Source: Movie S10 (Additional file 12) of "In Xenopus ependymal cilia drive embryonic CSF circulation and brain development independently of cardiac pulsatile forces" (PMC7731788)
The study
The authors use optical coherence tomography (OCT), a label-free cross-sectional imaging method, to film the brain ventricles of living Xenopus tropicalis and test what cilia and the heartbeat each contribute to CSF movement.

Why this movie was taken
It is a drug test in a stage 49 tadpole embedded in agarose. Polystyrene microbeads were injected into the third ventricle as flow tracers, then sodium orthovanadate (Na3VO4, 10 mM, 25 nL), intended to slow ciliary beating, at the same site. Four rows, top to bottom: before injection, 5 min after, 20 min after, and 180 min after with multiple washes. Left column: greyscale OCT movies. Right column: matching temporal colour maps of 100 frames, where colour codes time. The rows are separate recordings played side by side. The caption gives 30 fps, without saying whether this is acquisition or playback. Scale bars 50 µm. Ventricles and head-tail direction are not labelled.

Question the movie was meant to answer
How do the particles in the ventricles behave in each of the four recordings, and does this differ between regions?

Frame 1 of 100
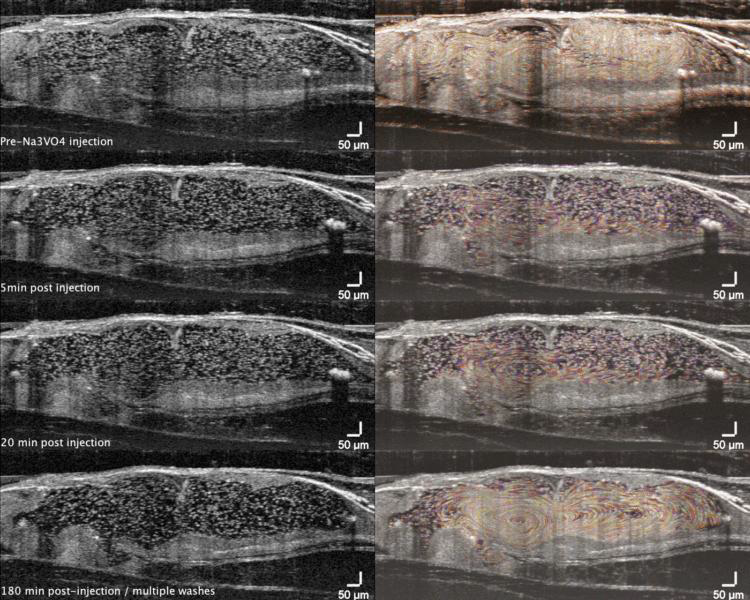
This is the CSF-filled ventricular system of a living tadpole, cut lengthwise by OCT, with a thin roof over a thicker floor of neural tissue. Three chambers run into each other: the third ventricle at the rostral end, the midbrain ventricle, and the long fourth ventricle under the tapering roof. The fold hanging from the roof marks the midbrain-fourth ventricle border; the study's labelled Movie S5 shows this same pre-drug recording. Ependymal cells lining such ventricles carry motile cilia, whose dynein motors spend ATP to bend the axoneme and push fluid along the wall; the heartbeat can add back-and-forth movement. Vanadate blocks dynein's ATPase cycle, so injecting it asks how much of the flow needs ciliary beating. It also inhibits other ATPases and phosphatases, so recovery after washing is an important control.

Beads fill all three chambers in every recording. One frame cannot show motion, but the time maps summarise each recording. Before the drug, dense tracks swirl through every chamber. At 5 min most beads leave dots and short streaks, so flow is much slower. At 20 min low loops are clearer in the midbrain ventricle. By 180 min nested whorls fill the midbrain and fourth ventricles, while the third ventricle stays dotted.

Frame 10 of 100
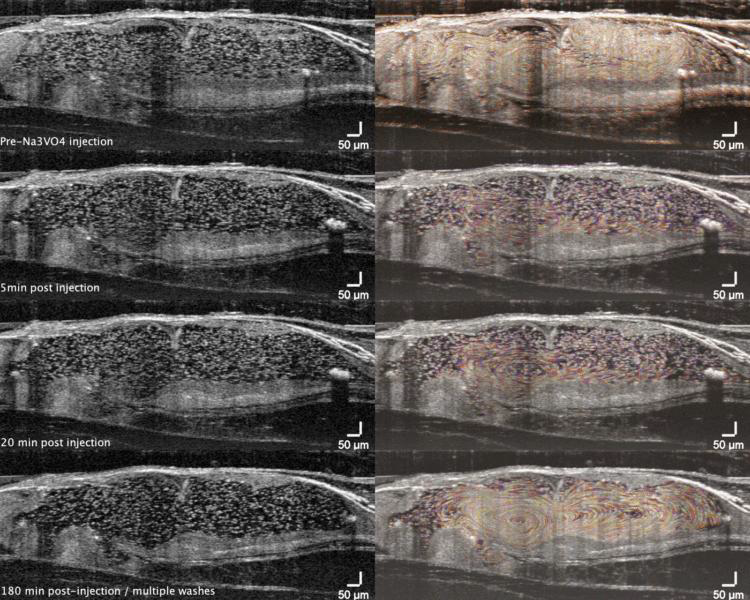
Before vanadate, CSF circulates briskly, caudally along the floor and rostrally under the roof. Following the bead pattern between frames gives about 100 µm/s along the fourth-ventricle floor, about 150 along the midbrain floor and about 50 back toward the third ventricle, if 30 fps is the acquisition rate. The same rostral-dorsal, caudal-ventral exchange is described in the Xenopus aqueduct (PMC3350447). The roof, fold and floor hold still, so wall movement is not what carries the beads.

At 5 min the block is deep but incomplete. Beads still move the same way along the midbrain and fourth-ventricle floors, at roughly a tenth of the pre-drug speed, while those in the third ventricle hardly move. Probably some cilia still beat slowly, and with unchanged polarity; residual pulsation alone would give no steady direction. The pre-drug map carries its time signal into tissue too, which suggests that the tissue itself moved at some point in that recording, so its whorls are better evidence of flow than its overall intensity.

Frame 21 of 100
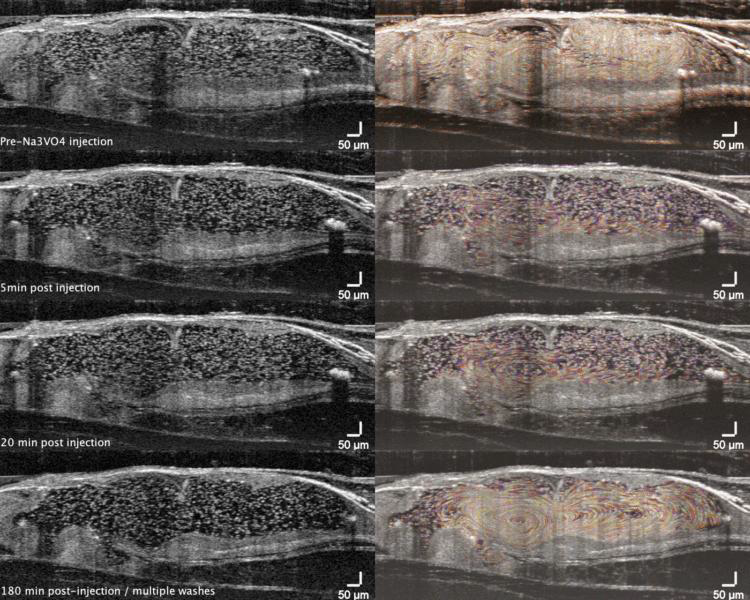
Each recording keeps a steady circulation, with no recovery or loss inside it. The roof, fold and floor hold their positions. If 30 fps is the acquisition rate, the movie so far spans about 0.7 s, roughly one tadpole heartbeat, so large wall pulsation looks unlikely.

At this scale CSF has almost no inertia, so circulation lasts only while something drives it; the slowing at 5 min is therefore a reading of lost drive, probably from slowed cilia. The 20 min recording has hardly gained on it. Midbrain CSF creeps at roughly 10 to 16 µm/s and CSF along the fourth-ventricle floor at roughly 10 in both, against about 180 and 95 before the drug, although the low loops look tidier in the 20 min map. At 180 min the drive is much restored: about 90 µm/s along the midbrain floor and about 40 along the fourth-ventricle floor, with a separate whorl on each side of the fold. The fold probably helps divide the circulation into two cells. The third ventricle remains the exception, with beads nearly still at 5, 20 and 180 min.

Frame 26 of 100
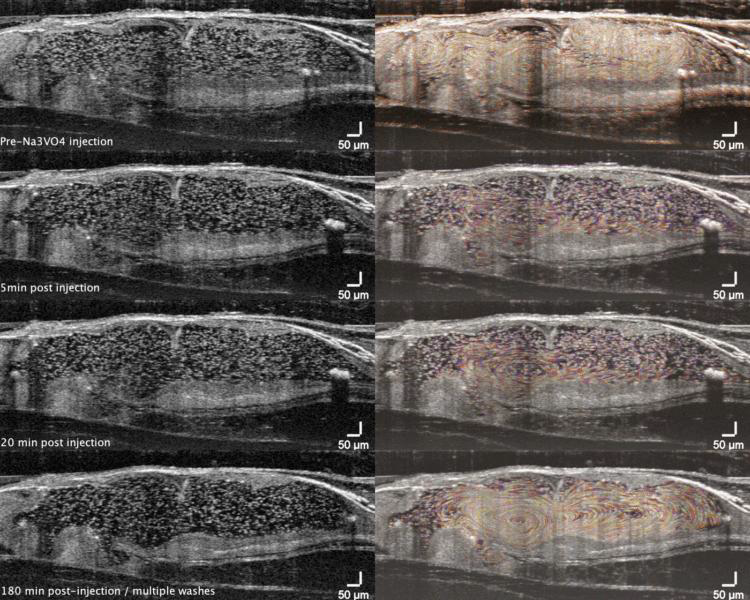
In the 5 min recording the tissue at the caudal end of the floor has begun to stir: the bright body there now sits about 4 µm nearer the fold than at rest, after a slightly larger excursion a moment ago, while the roof, fold base and neighbouring floor stay within about a micrometre. The beads move back and forth by only about a micrometre around it. A small muscle twitch or a tug on the caudal end would fit; the ventricle as a whole is not pulsing. The other three recordings hold still, and none gains or loses ciliary drive.

The regional comparison needs one caution. The fold's shape and the bright body differ between the pre-drug, 5-20 min and 180 min recordings, so the slice probably shifted. The 5 and 20 min sections match closely, making those two the safest local comparison.

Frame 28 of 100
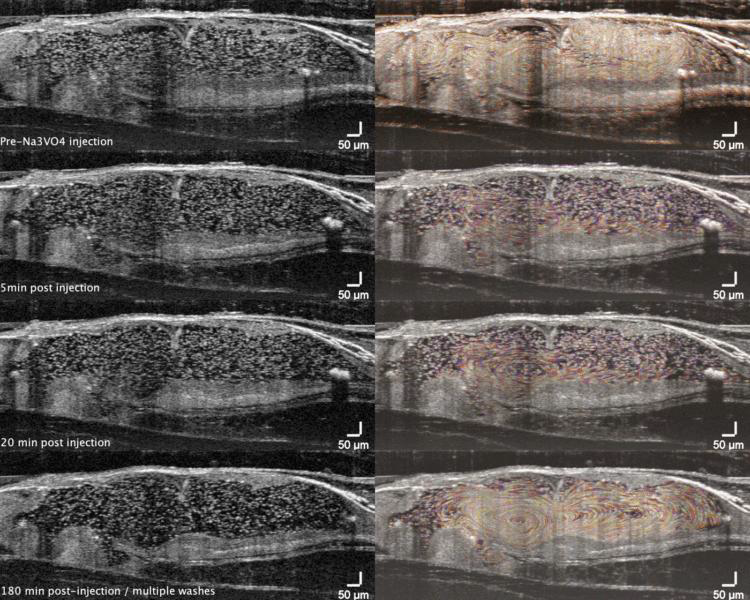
With ciliary transport reduced to about a tenth at 5 min, the tissue and CSF get a brief mechanical push that is faster than the flow itself. The bright body at the caudal end of the floor jumps to about 12 µm from rest, toward the fold, the peak of a disturbance that began several frames earlier. The roof and floor lift by about 3 µm, and the beads are carried about 4 to 5 µm rostrally and 3 µm upward in a single frame. The shift is largest at the caudal end, so the push probably comes from that side.

A twitch of the trunk or jaw muscles could do this, as could a slip in the agarose; a heartbeat should recur at a regular interval. Pushes of this kind displace fluid without the directed transport that beating cilia provide. The other three recordings show no comparable shift.

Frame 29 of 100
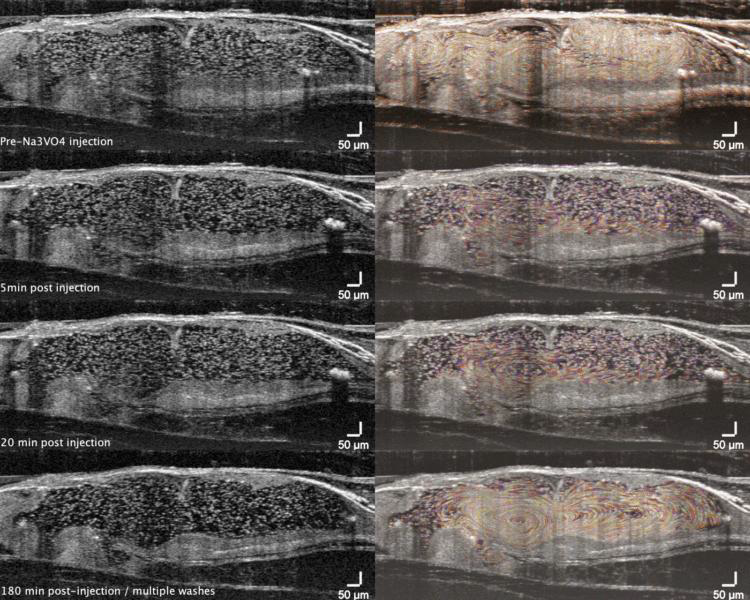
In the 5 min recording the caudal floor tissue springs back. The bright body has recovered about two thirds of its 12 µm shift, to where it stood just before the jump, and the roof and floor have dropped back by about 2 µm. The beads also reverse, having regained about half of their rostral displacement. This argues against a permanent slip in the agarose and suggests elastic tissue rebounding after a brief push. Because beads and tissue move together and then reverse, a real movement of the animal is more likely than a one-frame scan fault; a twitch fits best, and only repetition at a regular interval would point to the heart.

For CSF, such an out-and-back push mostly sloshes beads to and fro. It could not replace the sustained drive of beating cilia. The other three recordings show no such movement.

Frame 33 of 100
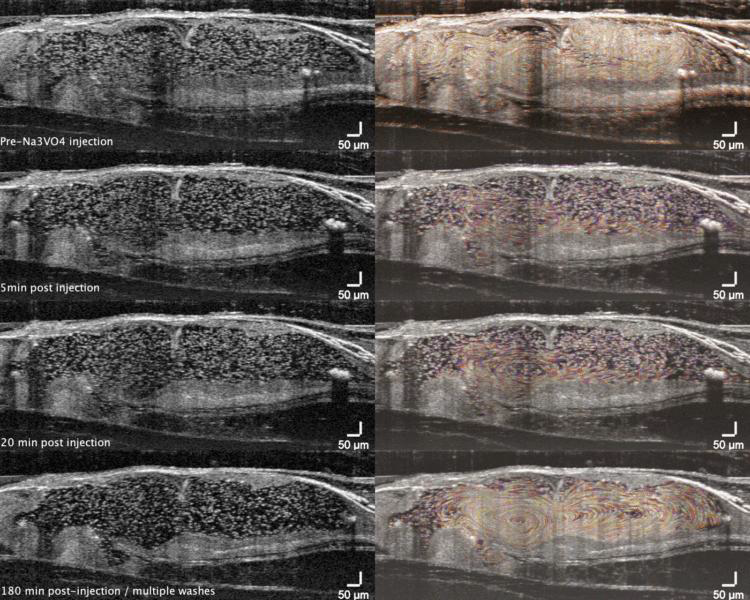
After the push, the floor tissue in the 5 min recording relaxes the rest of the way: the bright body drifts from about 4 µm to about 1 µm from rest without a second push or visible ringing, as expected of a soft, well-damped brain wall. Within two frames of the peak the beads were back where they had started, so the push moved CSF out and back with almost no net transport. The interval is about 0.13 s if 30 fps is the acquisition rate, too short for another heartbeat, so the absence of a repeat does not rule the heart out.

With the tissue quiet again, the slow caudal creep of beads along the floor resumes. That separates the two motions: a brief slosh imposed from outside, and a weak, steady, one-way drive that probably comes from cilia still beating. The roof and fold hold still in the other three recordings.

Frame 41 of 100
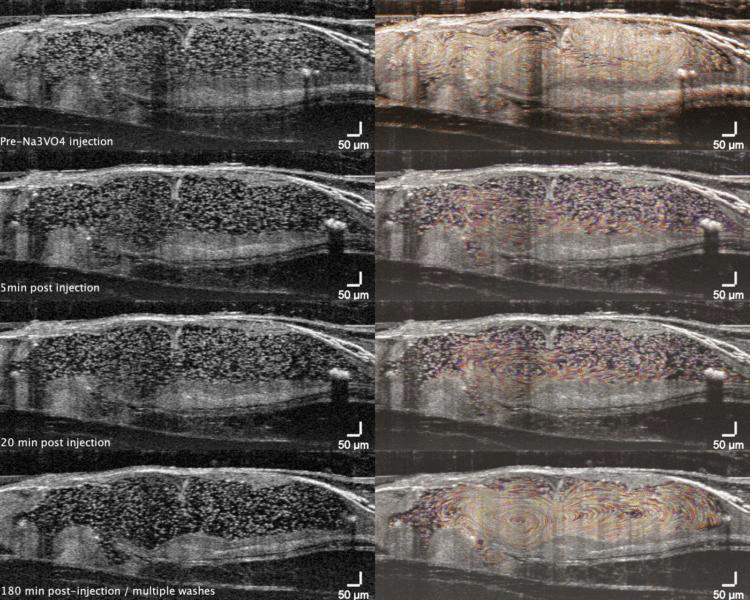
The brain wall stays mechanically quiet while each recording keeps its own flow speed, so nothing here shows ciliary drive being lost or regained. In the 5 min recording the tissue mound and the bright body at the caudal end show no second push. If 30 fps is the acquisition rate, about 0.4 s has passed since the first, still short of the rough 0.7 s heartbeat I assumed.

This quiet stretch gives a clean comparison of the two drugged recordings. At both 5 and 20 min CSF creeps rostrally under the midbrain roof at about 9 to 14 µm/s and caudally along the midbrain floor at about 13 to 16, and beads in the third ventricle are almost stationary. The block is therefore about as deep at 20 min as at 5 min. Beads stay spread from roof to floor in all four recordings, so the poor transport is not a loss of tracer by settling. It probably reflects cilia that beat slowly or only in part.

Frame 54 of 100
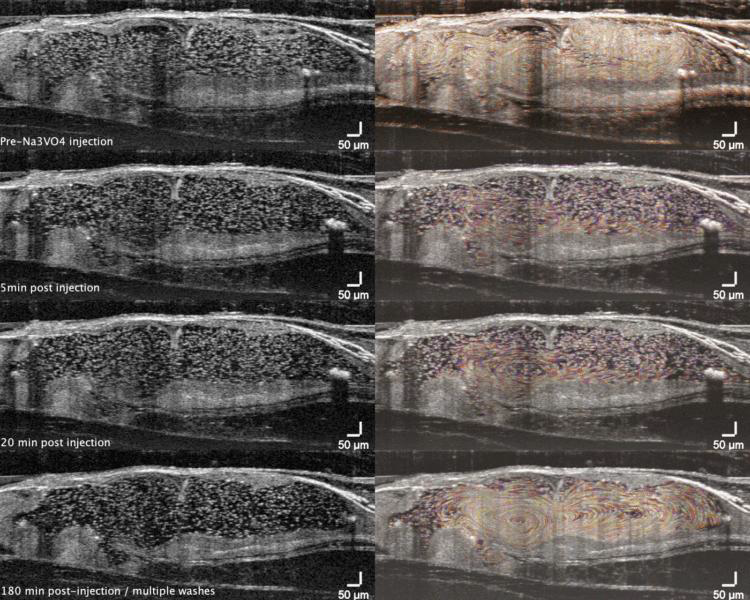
Before the drug, CSF flowing rostrally under the midbrain roof does not move evenly: over the movie so far its speed rises and falls about 1.5 times per second, by roughly 15 to 20 µm/s around a mean near 55, if 30 fps is the acquisition rate. That is a plausible tadpole heart rate, so the heart probably adds a ripple here, without reversing the stream that cilia appear to drive. The floor flow shows no clear ripple. The wall stays still in all four recordings, and the bright body in the 5 min recording has not moved again in about 0.9 s, so a regular heartbeat is a poor explanation for that single push; a twitch fits better.

The maps add one regional detail. Beside the tissue mound on the floor, a narrow recess carries time signal at 5, 20 and 180 min, so fluid there probably keeps moving. It may be the recess of the third ventricle that reaches down behind the mound, but moving beads above can also cast flickering OCT signal into deeper tissue.

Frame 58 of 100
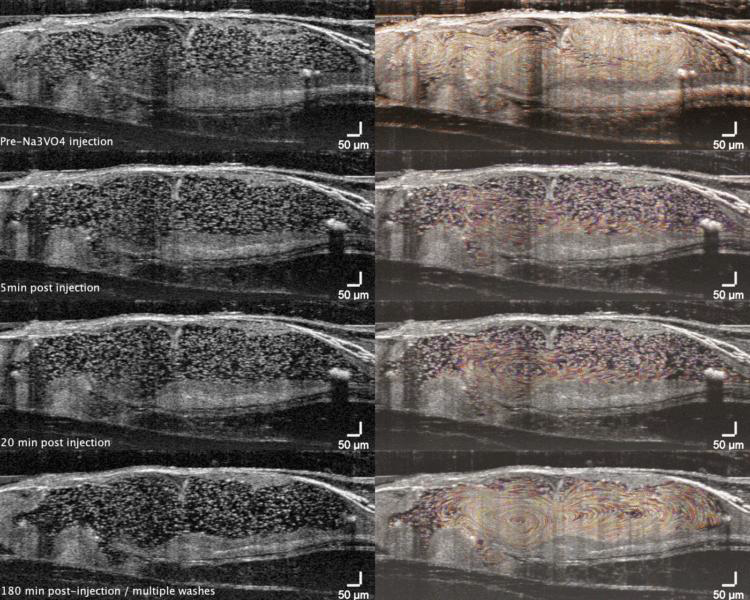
The system stays in its four separate states, with no visible change in ciliary drive within any recording. The fold, the floor mound and the bright body at the caudal end all keep their positions to within about a micrometre, and the displacement in the 5 min recording does not recur. At 30 fps acquisition, about a second has now passed since it, which further favours an isolated twitch over a regular heartbeat.

One regional detail limits the pre-drug comparison. Just under the roof of the midbrain ventricle, beside the fold, a small dark pocket holds few beads and leaves little time signal, although tracks swirl around it. It is probably a sheltered recess of the lumen. Missing tracks there probably reflect missing tracer, so they do not show that CSF is still, unlike the roof region at 5 min, where beads are plentiful yet leave mostly dots.

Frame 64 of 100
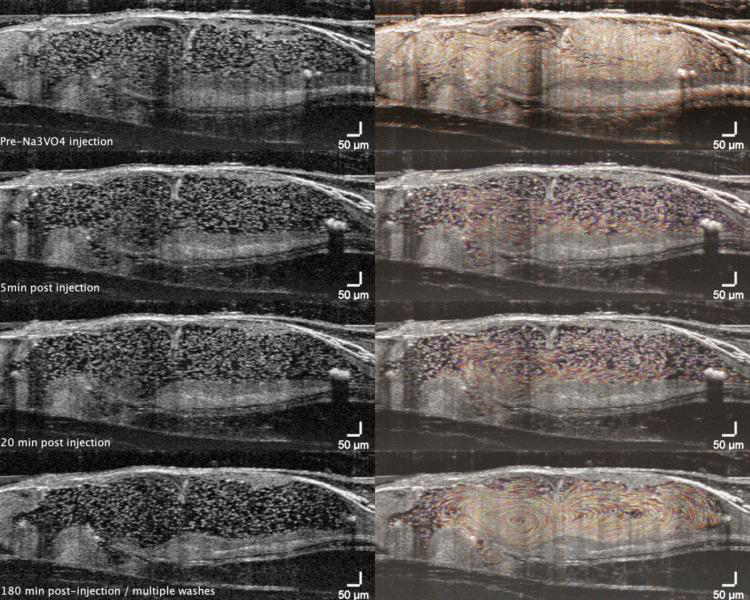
In the pre-drug recording the whole head begins to shift: roof, skin, fold and floor together slide about 5 µm caudally, and the caudal end starts to dip. Because skin and brain move as one, this is a movement of the animal or of its mounting and not a pulsing ventricle wall. The circulation carries on through it, so ciliary drive is unaffected. The other three recordings hold still.

The 180 min recording hints at how recovered circulation is organised. In the fourth ventricle, long tracks surround a small, darker, more broken patch within the whorl, at the depth where caudal flow along the floor gives way to rostral flow above. Fluid near the centre of a vortex moves slowly, so beads there leave short marks even with cilia working well along the walls. This cautions against reading every dotted patch as drug block. The dots in the third ventricle at 180 min differ, because no moving whorl surrounds them.

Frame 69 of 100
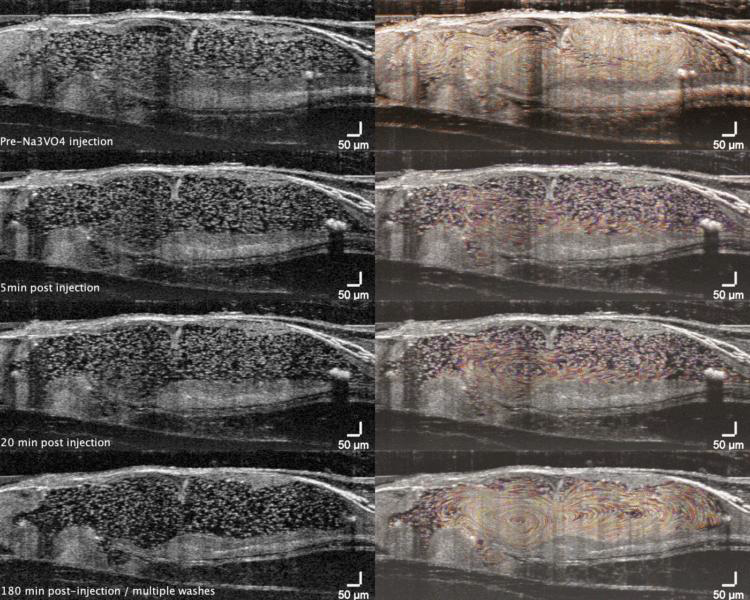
The pre-drug tadpole's head keeps moving, now about 11 µm caudally from where it rested, with the caudal end dipped by about 8 µm and the rostral roof almost level, so the section is tilting as well as sliding. The movement has built smoothly over about 0.4 s if 30 fps is the acquisition rate, too slow and too global for a heartbeat acting on the ventricle. A slow muscle contraction, such as a breathing or trunk movement, would fit, but its source lies outside the field.

In the 5 min recording the bright body at the caudal end of the floor stays in place to within a fraction of a micrometre, so the earlier push has not recurred. With about 1.4 s passed, a regular heart-driven push there is unlikely.

Neither recording gains or loses ciliary drive. Beads before the drug keep streaming past the moving tissue, as expected if cilia carried with the wall go on pumping.

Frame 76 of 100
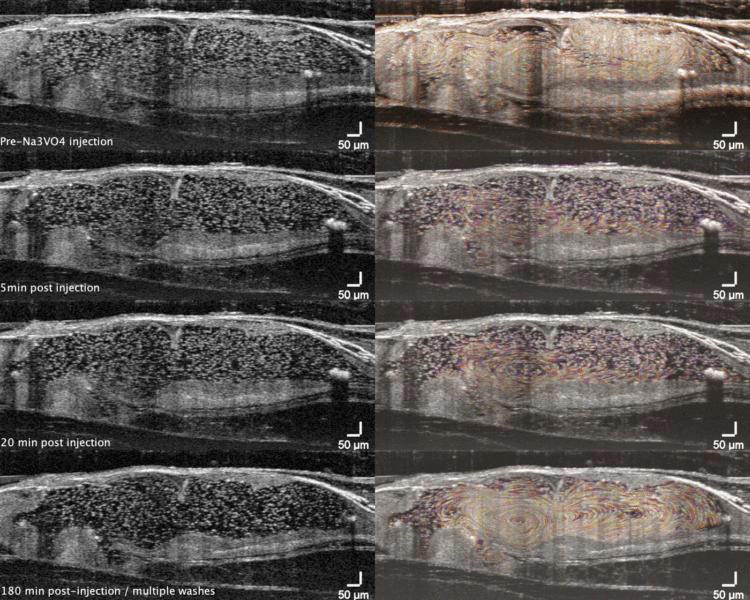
The head movement in the pre-drug recording has passed its peak, at about 14 µm caudally with the caudal end dipped by about 9 µm, and is now relaxing; about 8 µm remains. Skin, roof, fold and floor return together, which again points to the animal moving and not to the ventricle pulsing. It leaves caudal flow along the fourth-ventricle floor running, so this circulation does not depend on a still head. The bright body in the 5 min recording makes no new excursion.

The steady anatomy at 5 and 20 min helps with one alternative. Injecting fluid can swell a ventricle and change its flow without touching the cilia. Yet roof, floor and fold match between these two recordings to within about 4 µm, and flow is slow in both. A swelling that subsided between them is therefore not seen, and the persistent slowing fits cilia still held back by vanadate. Swelling between the pre-drug and 5 min recordings cannot be judged, because the slice shifted.

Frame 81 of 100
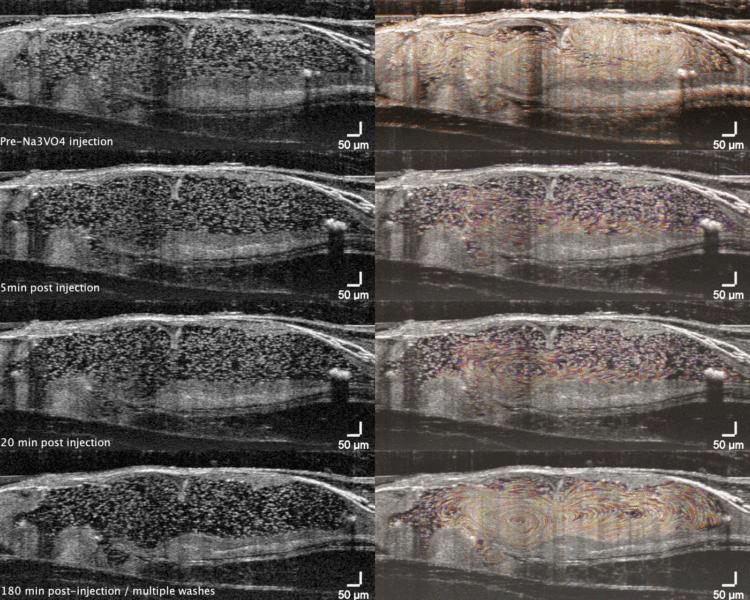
The pre-drug head continues to settle, with about 4 µm of its caudal shift left. In the 5 min recording a second, weaker disturbance passes: the skin over the caudal end jerks by about 3 µm and the floor by about 2 µm, but the bright body hardly moves and the beads shift by less than a micrometre. It is probably another small twitch, since it follows the first by about 1.6 s and differs in pattern. Neither movement changes the ciliary drive.

The injection site bears on the regional pattern. Vanadate was put into the third ventricle, and CSF there suffers most: bead speed falls to about 1 to 2 µm/s at 5 and 20 min, under a twentieth of its pre-drug value, against roughly a tenth in the midbrain and fourth ventricles. It also recovers least, with little flow at 180 min while the midbrain floor regains about half its speed. A drug gradient from the injection site would explain this, as would local injury from the needle.

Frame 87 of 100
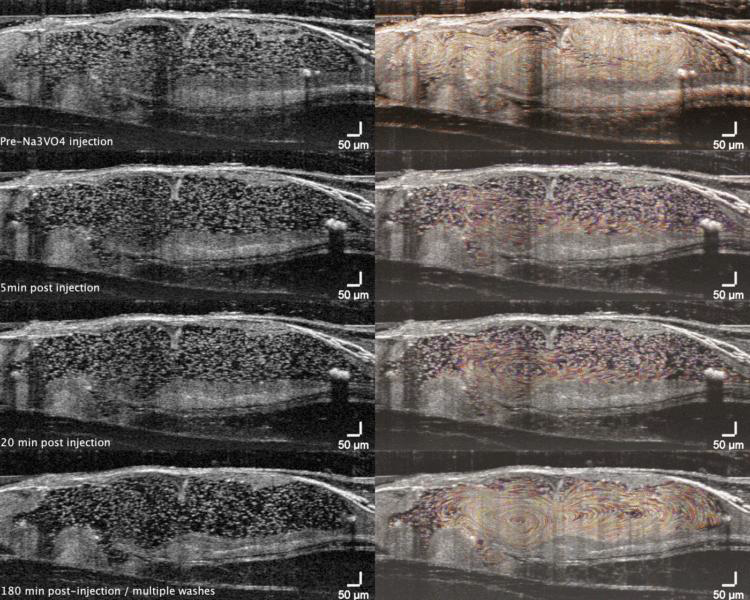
The pre-drug head is almost back at rest, the 5 min tissue is quiet again, and no recording gains or loses ciliary drive.

The beads settle the direction of the 180 min whorls: both turn in the same sense. On each side of the fold CSF runs caudally along the floor and returns rostrally above it, so where the whorls meet at the fold they do not simply drive each other like meshed gears. Floor cilia that push caudally along the whole length would give this pattern, with the return flow forced by the closed chamber or helped by roof cilia. Earlier OCT work likewise found midbrain and posterior hindbrain flow fields of the same sense in Xenopus (PMC6470164).

The third ventricle differs. Before the drug it holds its own whorl turning the opposite way, caudal under the roof and rostral below. At 180 min that whorl has not returned, and beads near the midbrain border drift with the midbrain whorl, probably dragged by it.

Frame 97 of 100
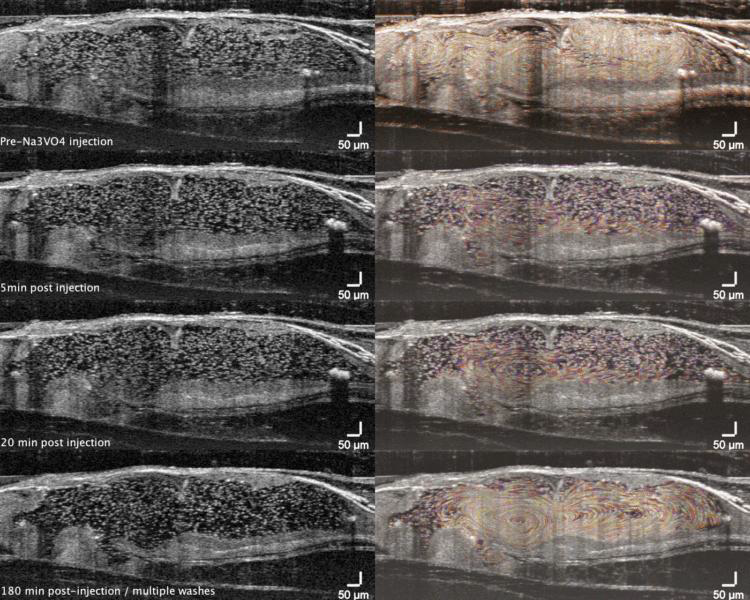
The tadpole's CSF circulation ends this stretch as it began, with a separate flow speed in each recording and no visible gain or loss of ciliary drive. The roof, fold and floor mound are still, the pre-drug head having returned to rest.

Taken together, the recordings fit a reversible but uneven loss of drive. The direction of flow in the midbrain and fourth ventricles never changes, only its speed: about 140 µm/s along the midbrain floor before vanadate, about 17 at 5 and 20 min, and about 85 by 180 min. The fourth-ventricle floor regains about a third of its speed and the third ventricle very little. Slowing without loss of direction is what impaired ciliary dynein should give, since the drug would reduce beating without changing how the cilia are oriented. Recovery after washing argues against lasting damage to most of the ventricle lining. However, cilia are not resolved and this movie has no vehicle-injected tadpole, so effects of injection or of vanadate on other enzymes cannot be excluded.

